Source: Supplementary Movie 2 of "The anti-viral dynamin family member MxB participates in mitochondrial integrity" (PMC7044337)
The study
MxB is a large GTPase of the dynamin family, best known as an interferon-induced anti-viral protein reported at nuclear pores. The authors study where MxB is found in cultured liver-derived cells and what it does there, using antibody staining, tagged proteins, live imaging, electron microscopy, cell fractionation, and mutant expression or knockdown.

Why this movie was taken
Fixed cells give only single time points, so the authors filmed living cells to follow MxB over many hours. Hep3B human hepatoma cells were co-transfected with MxB tagged with mCherry (shown red) and Mito-GFP, a mitochondrial marker made with a mitochondrial targeting sequence (shown white). No other treatment is stated for this movie. It is a single panel, filmed on a fluorescence microscope at 37 °C and 5% CO2, one frame every 5 min. The printed clock runs from 0.00 h to 16.58 h. No scale bar is visible in the frames checked.

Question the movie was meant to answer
How is tagged MxB distributed in a living cell over many hours, does that distribution change, and how does it relate in space to the mitochondria?

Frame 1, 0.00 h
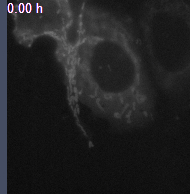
These Hep3B hepatoma cells carry two reporters: Mito-GFP, which is imported into mitochondria and outlines the network, and MxB-mCherry, which follows a dynamin-family GTPase. In other work, such GTPases self-assemble and often act on membranes, and MxB is best known at nuclear pores as an interferon-induced antiviral factor. Here MxB comes from a plasmid, so its appearance will not require interferon. The film asks where MxB accumulates as it is made, whether it stays put, and whether its location follows the mitochondria, which fuse, divide and travel along microtubules.

At the start the mitochondria look healthy. Long tubules run in parallel down a narrow cell process to its tip, probably along bundled microtubules. In the rounder cell beside it, shorter rods, curls and a few rings lie around and below a large nucleus, which excludes the marker. The haze in the cytoplasm is probably out-of-focus mitochondria plus some unimported GFP. Neighbouring cells differ in brightness, as expected from uneven transient transfection.

MxB-mCherry is not detectable, either at the nuclear rim or as cytoplasmic spots. The protein is probably not yet expressed, or is still below detection, so this frame serves as a baseline for the mitochondria.

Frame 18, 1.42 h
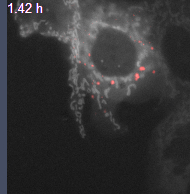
The round cell has begun accumulating visible MxB-mCherry, and the protein appears as discrete cytoplasmic foci from the start. Specks are barely visible at about 0.9 h, clear by 1.2 h, and brighter, larger and more numerous at 1.42 h. This is probably self-assembly, as expected for a dynamin-family GTPase, fed by new synthesis or by a diffuse pool too dim for the display; in a companion movie of another Hep3B cell, MxB stays diffuse for hours before it condenses. The largest foci, beside and beneath the nucleus, look lobed, so smaller ones may be clustering or fusing, though growth in place is also possible.

MxB forms no continuous nuclear rim here. Its foci lie mostly in the perinuclear cytoplasm among the mitochondria, some apparently touching them, but Mito-GFP is hardly stronger at the foci than just around them, and most tubules carry none. Touching could therefore be simple crowding.

The neighbour with the long process shows a faint, diffuse MxB haze at about 0.75–1.0 h, which then fades, so it may express a little MxB too.

Mitochondria remain tubular and Mito-GFP is brighter, while the cell's lower margin has pulled in, leaving a mitochondria-containing extension. Nothing yet links that reshaping to MxB.

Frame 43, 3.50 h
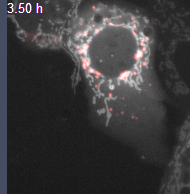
MxB is now accumulating mainly around the nucleus, where small foci have grown and gathered into a broken collar of large, irregular assemblies. The two biggest at 1.42 h enlarge and flatten along the nuclear edge yet remain separate, while chains of smaller foci on the opposite flank pack into clusters by about 2.8 h. Continued synthesis plus clustering or coalescence probably drives this; transport toward the nucleus is possible but untracked. The gaps argue against a uniform nuclear-pore coat.

Mitochondria also become denser around the nucleus, and Mito-GFP comes to overlap the largest assemblies: it is barely enriched there at 1.42 h but about 1.4 times the surrounding level by 2.9 h. That strengthens the spatial association and suggests that it follows foci growth, but both may simply crowd into the thick perinuclear cytoplasm. Long tubules without MxB persist, so there is no general fragmentation.

The lower margin has spread into a broad lamella with few mitochondria and only small MxB foci, so its earlier retraction was temporary. The neighbouring cell's faint, hazy MxB reappears from about 2.5 h. Weak expression in that cell, visible only where it is thick or in suitable focus, would explain the coming and going.

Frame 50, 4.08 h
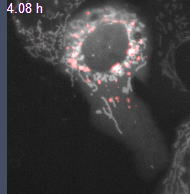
MxB's perinuclear collar now largely keeps its layout, with local rearrangement rather than wholesale redistribution, while MxB still accumulates more slowly: the area of bright foci grows by roughly 15%. The two biggest assemblies keep their places along the nuclear edge while the nucleus shifts and becomes less round, so they are probably held within the surrounding cytoplasm or tethered nearby. On the opposite flank, a compact cluster loosens after about 3.8 h into smaller MxB bodies with bare mitochondria between them. This suggests that some large assemblies are separable clusters, although a focus change could contribute.

Beneath the nucleus, mitochondria curl and pack into a band that is mostly free of MxB, while long tubules persist in the extension. Mitochondria can therefore crowd around the nucleus without being coated by MxB. The broad lamella meanwhile narrows into a tail, probably through edge retraction.

The neighbour's MxB haze fades again by about 3.8 h as its mitochondria spread and sharpen, so thickness or focus probably decides when that weak signal can be seen.

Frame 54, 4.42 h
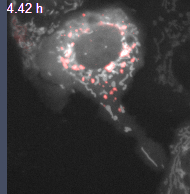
The cell is repolarizing while its MxB collar holds its place around the nucleus. From about 4.25 h, a broad, diffuse protrusion containing few mitochondria spreads toward the neighbour, while the old extension thins into a tail with a swollen tip. Probably actin-driven spreading on one side is paired with contraction or detachment on the other. The nucleus flattens, yet the largest MxB assemblies move with its edge, strengthening the case for perinuclear retention. Smaller foci gather as the tail's neck narrows, so crowding alone could explain that. Along the far nuclear edge, MxB forms a more continuous arc, though the collar remains broken.

Mitochondria are much more mobile. In the tail, a long tubule stretches, and by 4.25 h a separate, MxB-free rod lies farther out and continues toward the tip, consistent with division and microtubule transport. Beneath the nucleus, curls and rings rearrange within minutes without lasting fragmentation.

The neighbour's MxB haze returns as its mitochondria bunch up, so focus or thickness may contribute, but its own expression should stay open.

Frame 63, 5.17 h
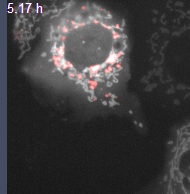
The cell is giving up its long tail and spreading a broader front, and MxB foci in the tail's neck are drawn in toward the perinuclear collar. The swollen tip holds until 4.50 h, when its mitochondrion kinks as if compressed, and has recoiled by 4.67 h. This probably reflects loss of adhesion plus actomyosin contraction. From about 4.83 h, a mitochondria-poor lamella fills the angle beside the shortening tail.

As the neck draws in, scattered MxB foci converge beneath the nucleus and by 5.00–5.17 h form a lobed cluster. Clustering therefore contributes to the growth of assemblies here, though fusion is unresolved and cytoplasmic flow could bring foci together without motors. The nucleus rounds up and shifts with its largest assemblies still alongside, supporting perinuclear retention.

Tail mitochondria become short rods, then dots, without MxB on them, so this local shortening does not require visible MxB foci. Around the nucleus, tubules and rings persist. The neighbour's haze weakens as its mitochondria sharpen, again favouring a focus or thickness effect.

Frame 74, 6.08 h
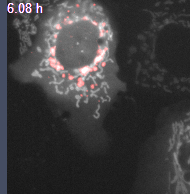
The cell finishes withdrawing its old tail and sends mitochondria back out into new protrusions, while most MxB stays in the perinuclear collar. By 5.75 h the tail is reduced to a thin strand, probably a retraction fibre. The lower lamella, after advancing and pulling back, lengthens into a mitochondria-poor tongue. From about 5.67 h, the packed mitochondria beneath the nucleus unfold into separate tubules, and one reaches the tongue's base by 6.08 h, probably along microtubules.

This spatial uncoupling argues against a general MxB coat on mitochondria, although those within the largest assemblies may still be held or simply crowded there. The lobed MxB cluster beneath the nucleus compacts into one body by about 5.67 h, and smaller bodies now bridge much of the gap between the two largest assemblies. Both changes fit coalescence, but true fusion is unresolved. The collar keeps its gaps and moves with the nucleus.

The neighbour's MxB haze is no longer evident, leaving its own expression unproven.

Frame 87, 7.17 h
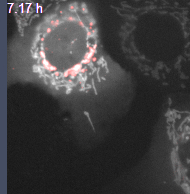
MxB foci beneath the nucleus now join the perinuclear collar. The lobed body that lay apart from the nuclear edge until about 6.25 h is close beside it by 6.67 h, and by 7.00 h it has packed with the flanking bodies into one elongated assembly. Gaps remain and small foci stay separate on the opposite side. Dynein-driven transport is possible; nuclear movement or cytoplasmic flow could also close the distance, and true fusion remains unresolved. The bright MxB area as a whole shrinks by about a sixth over this hour. Compaction could explain part of that, but net accumulation has evidently ended.

Many mitochondria beneath the nucleus do not follow MxB inward: through 7.00 h they stay spread as branched or curved tubules, before some bunch closer by 7.17 h. One MxB-free mitochondrion lies isolated in the tongue from 6.83 h, bending and then straightening, probably along microtubules. This weakens simple co-crowding as the full explanation for MxB gathering, though mitochondrial signal still overlaps the largest assemblies.

The tongue narrows and partly re-spreads, while broad lamellae expand on both flanks, so the cell keeps remodelling its edge without dispersing the collar.

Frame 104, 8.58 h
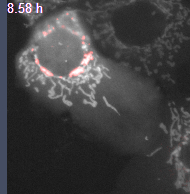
The cell commits to one long protrusion while the visible MxB in its collar falls by about a third. The old tongue and broad flank merge by 7.67 h into a single front advancing toward the lower neighbour; the opposite lamella retracts by about 7.83 h, then the lower margin re-spreads, consistent with repolarization.

Beneath the nucleus, MxB's satellite foci disappear by about 8.08 h as the large assemblies become smoother and flatter along the nuclear edge. Absorption alone would not lower the total: the large assemblies shrink too, so disassembly or net loss is likely, with focus a possible contributor. The elongated assembly formed earlier parts and rejoins before showing two bodies by 8.33 h, so that joining was probably clustering without complete fusion.

Mitochondria bunch beneath the nucleus around 8.08 h, then fan into the protrusion as long, MxB-free tubules, probably along microtubules. Mitochondrial signal still overlaps the assemblies, so MxB may engage only a perinuclear subset. Diffuse Mito-GFP in the mitochondria-poor front suggests some reporter remains unimported, with no clear sign of network collapse.

The lower neighbour, a different cell from the one that showed haze earlier, begins to show sparse MxB signal from about 7.9 h.

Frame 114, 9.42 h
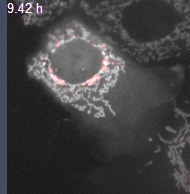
The cell now pulls its body forward into the protrusion, and the MxB collar travels with the nucleus as one unit while continuing to shrink, by about 15% in area. From about 9.0 h the nucleus shifts toward the front and becomes oval while the lower rear margin draws in. The large assemblies keep their order along its edge, which strengthens the case for perinuclear retention, though not for direct attachment.

Exchange continues at the margins. The lobed assembly on the leading side becomes slimmer by 9.00–9.17 h as small foci appear just outside it, and the focus beneath the nucleus moves slightly off the edge. Shedding is likely; rotation or focus could mimic it.

Mitochondria shift from spread tubules to packed curls, rings and short pieces, probably compressed as the body advances; division may contribute. Some lie thinly along the nuclear edge in MxB-free gaps, so perinuclear position alone does not recruit visible MxB.

Diffuse Mito-GFP fills this nucleus but not the neighbour's, as it has since about 4 h, supporting a stable pool of unimported reporter. The front's distal part fades while one flank spreads and ruffles.

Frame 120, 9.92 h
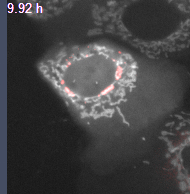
The cell continues to move forward, and its shrinking MxB collar is carried with the nucleus. The nucleus advances steadily, the rear margin pulls away from the cell behind it, and the front re-spreads into a smooth, broad lamella. Actin-driven spreading and rear contraction probably power this. Dark nucleolar patches keep nearly the same orientation, so the nucleus translates with little rotation while the large assemblies hold their order, again favouring perinuclear retention. Meanwhile the bright MxB area drops by about a fifth.

The leading-side assembly, lobed at 9.50 h, tightens into a compact block by 9.92 h, and its nearby satellites are no longer distinct. Reabsorption, disassembly or focus could explain this, so satellites are not simply accumulating at its expense. One small MxB focus does separate from the nuclear edge as the nucleus moves on, so not every focus is equally retained.

Mitochondria crowd the leading side, but one long, MxB-free tubule stays ahead of the mass, pointing into the front, probably along microtubules. The haze-bearing cell behind has left the field. In the lower neighbour ahead of the front, diffuse MxB signal strengthens, which suggests that this second cell has its own low expression.

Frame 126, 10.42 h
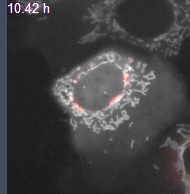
The cell hauls its rear forward while its MxB collar stays perinuclear, loses about another fifth of its bright area and changes internally. The pointed rear corner holds until about 10.25 h, then rounds up by 10.42 h, consistent with adhesion release and contraction. The leading-side MxB block separates into two adjoining bodies by about 10.17 h and stays divided, so its tightening at 9.92 h was not lasting fusion. The flatter assembly beside it remains intact. Dark nucleolar patches and the collar turn slightly in the same sense, by no more than about 15°, so nucleus and MxB still move together as far as can be resolved.

Mitochondria fan toward the front as short, branched tubules. The long leading tubule gives way around 10.25 h to separate MxB-free rods in the lamella, probably through division and microtubule transport; visible MxB foci are not needed there.

The lower neighbour's diffuse MxB signal strengthens further and fills the gaps between sharp mitochondria rather than following them. Its own diffuse, low-level expression is the simplest reading, though out-of-focus foci remain possible.

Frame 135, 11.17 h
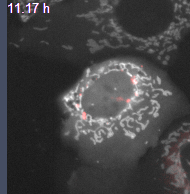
MxB's collar loosens on one flank, where the large flat assembly swings off the nuclear edge and comes to lie across the nuclear outline. One end starts to tip inward at 10.50 h; by 10.83 h it is a tapering streak with a blurred inner part, and by 11.17 h a compact edge focus plus a fading remnant. It has probably slid above or below the nucleus or into an envelope fold. Partial disassembly could also explain the fading, and entry into the nucleoplasm is not shown. Mitochondria without visible MxB now line the vacated edge, so they did not follow it.

On the leading side, one of the two bodies separates as a small focus, while the opposite assembly shortens but stays put: retention is local and reversible. Together these changes cut the bright MxB area by about a third.

One spot within the nuclear outline appears as a short rod at 10.92–11.00 h, so these spots are probably mitochondria over or under the nucleus.

The cell keeps advancing, its mitochondria re-fanning as curled tubules. The lower neighbour's MxB haze persists among sharp mitochondria, favouring its own diffuse expression.

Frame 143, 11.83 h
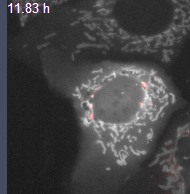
MxB keeps losing its foothold around the nucleus. The remnant lying across the nuclear outline shrinks steadily and is barely a speck by 11.83 h, without travelling back to the edge or brightening the focus beside it. That neighbouring focus also shrinks late, and the two largest bodies each lose roughly a third of their area. Because what remains of them stays about as bright, general bleaching is unlikely; disassembly, or drift out of focus for the remnant, fits better. Retention itself holds for those two: they keep opposite positions as the nucleus shifts and rounds, although the leading-side one stretches into a taper by 11.50 h, then compacts with small satellites outside it, suggesting limited shedding. The collar is now a few separate bodies, with about a tenth of the bright area it had at its 5 h peak.

From about 11.42 h, the cell spreads a mitochondria-free lamella from its trailing side beside the large neighbour, so it is no longer simply advancing one way. Mitochondria crowded in the trailing corner open into separate tubules. Those beneath the nucleus lengthen into branched tubules, then by 11.83 h include more short pieces farther out, probably through division and transport, mostly without visible MxB.

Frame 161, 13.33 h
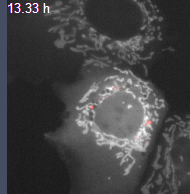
MxB's remaining bodies slide around a nucleus that is not turning. From about 12.2 h they shift in the same rotational sense: one flank's body moves up, the foci ahead of it pass over the top of the nucleus, and the opposite body slides down, covering about 40–70° in all. Dark nucleolar patches keep their orientation to within a few degrees, so rotation of the nucleus cannot explain this. Cytoskeletal motors or flow in the perinuclear cytoplasm probably move the foci along the nuclear surface, which suggests that they are not fixed to it.

Retention also weakens. One large body shortens and appears to split by 12.33 h, and its pieces then sit off the nuclear edge beside dark vacuole- or droplet-like spaces. By 13.33 h the opposite body also lies outward among mitochondria. Loss of MxB, dispersal and focus could all contribute to the thinning.

Mitochondria crowd one side around 12.58 h, then form long, mostly MxB-free tubules curving around the nucleus, so MxB thinning brings no network collapse. The upper lamella meanwhile retracts, leaving pointed, probably still-adherent corners, as a lower flank spreads.

The lower neighbour's MxB haze fades by 13.08 h as that cell's mitochondria spread and sharpen, so its diffuse MxB may have thinned below visibility rather than gone.

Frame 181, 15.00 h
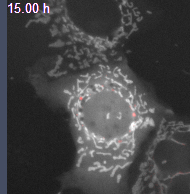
MxB settles into two compact perinuclear bodies with sparse small foci, and the loosening seen earlier partly reverses. The body that lay among mitochondria is back at the nuclear edge by about 13.9 h, while the opposite one stays beside the dark vacuole- or droplet-like spaces. The string of foci above the nucleus thins, through loss, dispersal or focus. The two large bodies no longer circle in one sense, so the earlier sliding was not sustained.

Mitochondria spread beneath the nucleus as curls, a long hairpin and then separate rods, mostly without visible MxB. The spots "inside" the nucleus become a long tubule by 14.75 h, then two short pieces, confirming mitochondria above or below it; division or focus could explain the pieces.

The pointed corners withdraw, and a new lamella extends beside the large upper neighbour by 15.00 h. In the lower neighbour, faint MxB signal lines a thin tubule from about 13.6 h and more clearly by 14.7 h. The line runs between two dark nuclear areas, probably a groove between nuclear lobes or two nuclei, so MxB and a mitochondrion may simply share a narrow cytoplasmic channel. Most other mitochondria in that cell lack MxB, and brighter ones elsewhere do too, so simple bleed-through is unlikely.

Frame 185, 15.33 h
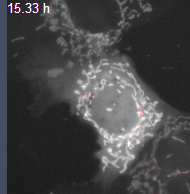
The cell pulls in its lower trailing flank while spreading toward the large upper neighbour, and its perinuclear MxB bodies ride along with the nucleus. From about 15.17 h the flank turns concave and develops small spikes, probably retraction fibres, as the opposite lamella broadens. Contraction and adhesion release behind, with actin-driven spreading ahead, would explain this.

MxB changes only locally. Beside the leading-side body, satellite foci draw close, making it lobed by 15.25 h, then loosen into a compact core with paler pieces at 15.33 h. The opposite body also becomes two-lobed, still near the nuclear edge. Small foci line the intervening nuclear edge more clearly, suggesting reversible clustering rather than stable fusion, though focus may contribute.

Beneath the nucleus, separate mitochondrial rods are squeezed into clumps, then appear by 15.33 h as curled, branched tubules, mostly MxB-free; new fusion or overlap could explain the branching. In the lower neighbour, MxB still lines the same thin tubule between its two nuclear areas. Persistence there shows a stable arrangement, but confinement in a nuclear groove explains it as well as binding to mitochondria would.

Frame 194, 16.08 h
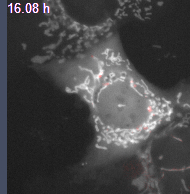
The cell pulls its rear in and then re-spreads it, and one perinuclear MxB body loosens from the nucleus toward the new front. Beneath the nucleus, extended mitochondria bend inward as the margin contracts, and by 15.83 h they form a packed band. A lamella almost free of mitochondria then grows past them by 16.08 h, probably actin-driven. The packed band contains shorter pieces at the end; compression, division or overlap could explain that.

Mitochondria also fan toward the large upper neighbour as branched tubules from about 15.83 h, probably along microtubules. The MxB body near the dark spaces shifts with them, and by 16.00 h there are separate foci there: one at the nuclear edge, one on a bright mitochondrial junction, and a tiny one farther out near a tubule's tip. Splitting and co-transport are plausible, though cytoplasmic flow could carry both. The opposite MxB body keeps its place at the nuclear edge, so retention still differs locally.

In the lower neighbour, MxB still lines the long thin tubule between its nuclear areas, while a diffuse haze returns among mitochondria at that cell's margin. MxB is thus not restricted to that tubule, and the groove remains a sufficient explanation for the line.

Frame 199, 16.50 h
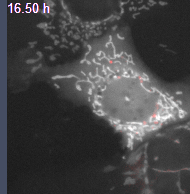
The cell abandons its lower lamella and commits to the front beside the large upper neighbour. The lamella narrows from 16.17 h, is a thin tail by 16.33 h, and then leaves only a short, mitochondria-filled stub, so the re-spreading at 16.08 h was brief. Adhesion release and contraction probably drive this. Mitochondria open into branched tubules ahead of the nucleus, and one extends into a side process, probably along microtubules.

The MxB focus from the mitochondrial junction moves farther from the nuclear edge, while the network around it rearranges almost completely by 16.25 h. Stable co-transport with that junction is therefore less likely. By contrast, a pair of foci stays at the end of one tubule along the nuclear edge, suggesting a more durable contact or shared confinement.

The opposite MxB body compacts and shifts downward along the nuclear edge, with a smaller focus separating behind it; by 16.50 h a faint streak lies there instead. Local exchange continues without a collar re-forming.

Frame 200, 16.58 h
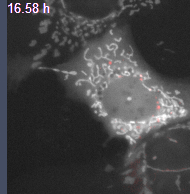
MxB is still reorganizing at the nuclear edge as the film ends. Where a faint streak led from the bright focus, MxB now forms a graded row of round beads. The streak may have condensed into beads, or the large focus may have slid back along the edge; one 5-min step cannot separate these.

The pair of foci stays at the end of its tubule, and a third spot at the other end is now clearer, which strengthens the case for durable contact. Beneath the nucleus, a continuous tubule now appears as two pieces with a barely visible MxB speck in the gap. Division is possible, but overlap or focus could mimic it. The outer MxB focus hardly moves while nearby mitochondria rearrange, so not every focus travels with them.

The lower stub pulls in, probably by contraction, and a mitochondrion extends farther into the side process without visible MxB. Overall, MxB ends as scattered, mostly perinuclear foci, without a continuous nuclear rim or general mitochondrial coat.

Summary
In this Hep3B cell, plasmid-made MxB-mCherry assembles into cytoplasmic foci that are held around the nucleus and later diminish. MxB is undetectable at 0.00 h and forms visible specks from about 0.9 h. By 3.5 h it makes a broken perinuclear collar of large assemblies, and its bright area peaks at about 4.6–5.3 h; after that, clustering continues without net gain. The bright area is about half its peak by 8–9 h, a third by 9.92 h and a tenth by 11.8 h, then stays low. The flat bodies still hug the nuclear edge and travel with the nucleus at 9.92 h. Retention loosens from about 10.5 h, and from about 12.2 to 13.3 h the remaining bodies slide 40–70° around a nucleus that does not turn. Scattered foci remain at 16.58 h.

Mito-GFP-labelled mitochondria keep rearranging as curls, branches and rods, probably along microtubules, with no lasting network collapse. The cell repeatedly spreads and retracts, probably driven by actin and contraction, but nothing shows that MxB causes this.

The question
Partly answered. Visible MxB is punctate and mostly perinuclear, and its distribution clearly changes: absent (0.00 h), large clustered assemblies (5.17 h), a few flat bodies (9.92 h), then small scattered foci (13.33 and 16.58 h). It never forms a continuous nuclear rim, although other work places full-length MxB mainly on the cytoplasmic face of the nuclear membranes (PMC7592211). The display appears to cut off dim MxB signal, so a diffuse pool cannot be excluded.

Mito-GFP is barely enriched at the first foci, but reaches about 1.4 times the surrounding level in the largest assemblies by 2.9 h, and a few foci stay beside a tubule late. Yet most mitochondria lack visible MxB, late foci show no average enrichment, and some mitochondria and foci move independently, so the association is partial or transient. Single-plane, low-resolution frames cannot separate membrane binding, internal location and crowding. One cell carries most of the evidence, and its MxB is overexpressed.

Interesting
MxB foci decline from about 5–7 h while mitochondrial signal stays bright. I am confident of the decline, not its cause. In a companion movie of MxB-mCherry alone, assemblies at 8–10 h disappear by about 11 h while diffuse signal stays bright, so dispersal into an unseen pool is the leading idea; related MxA condensates also disassemble reversibly in hepatoma cells when osmolarity changes (PMC9655878). Unclipped mCherry images, Z-stacks, pulse-chase tagging and blocking proteasomes or autophagy would test it.

Mito-GFP also fills the nucleus of the MxB-rich cell, strongly by about 4 h, while the large neighbour's nucleus stays dark. This rise starts before MxB is visible and does not reverse as MxB foci vanish, so excess reporter is more likely than MxB-impaired import. Comparing cells matched for Mito-GFP, with and without MxB, plus import assays would help.

In the lower neighbour, faint MxB lines a thin mitochondrial tubule from about 13.6 h. The tubule lies between two dark nuclear areas, probably a groove, and in the companion movies MxB lines similar clefts. Shared confinement is therefore as likely as binding. Single-colour controls, and super-resolution or immuno-EM of interferon-induced endogenous MxB, would test this.

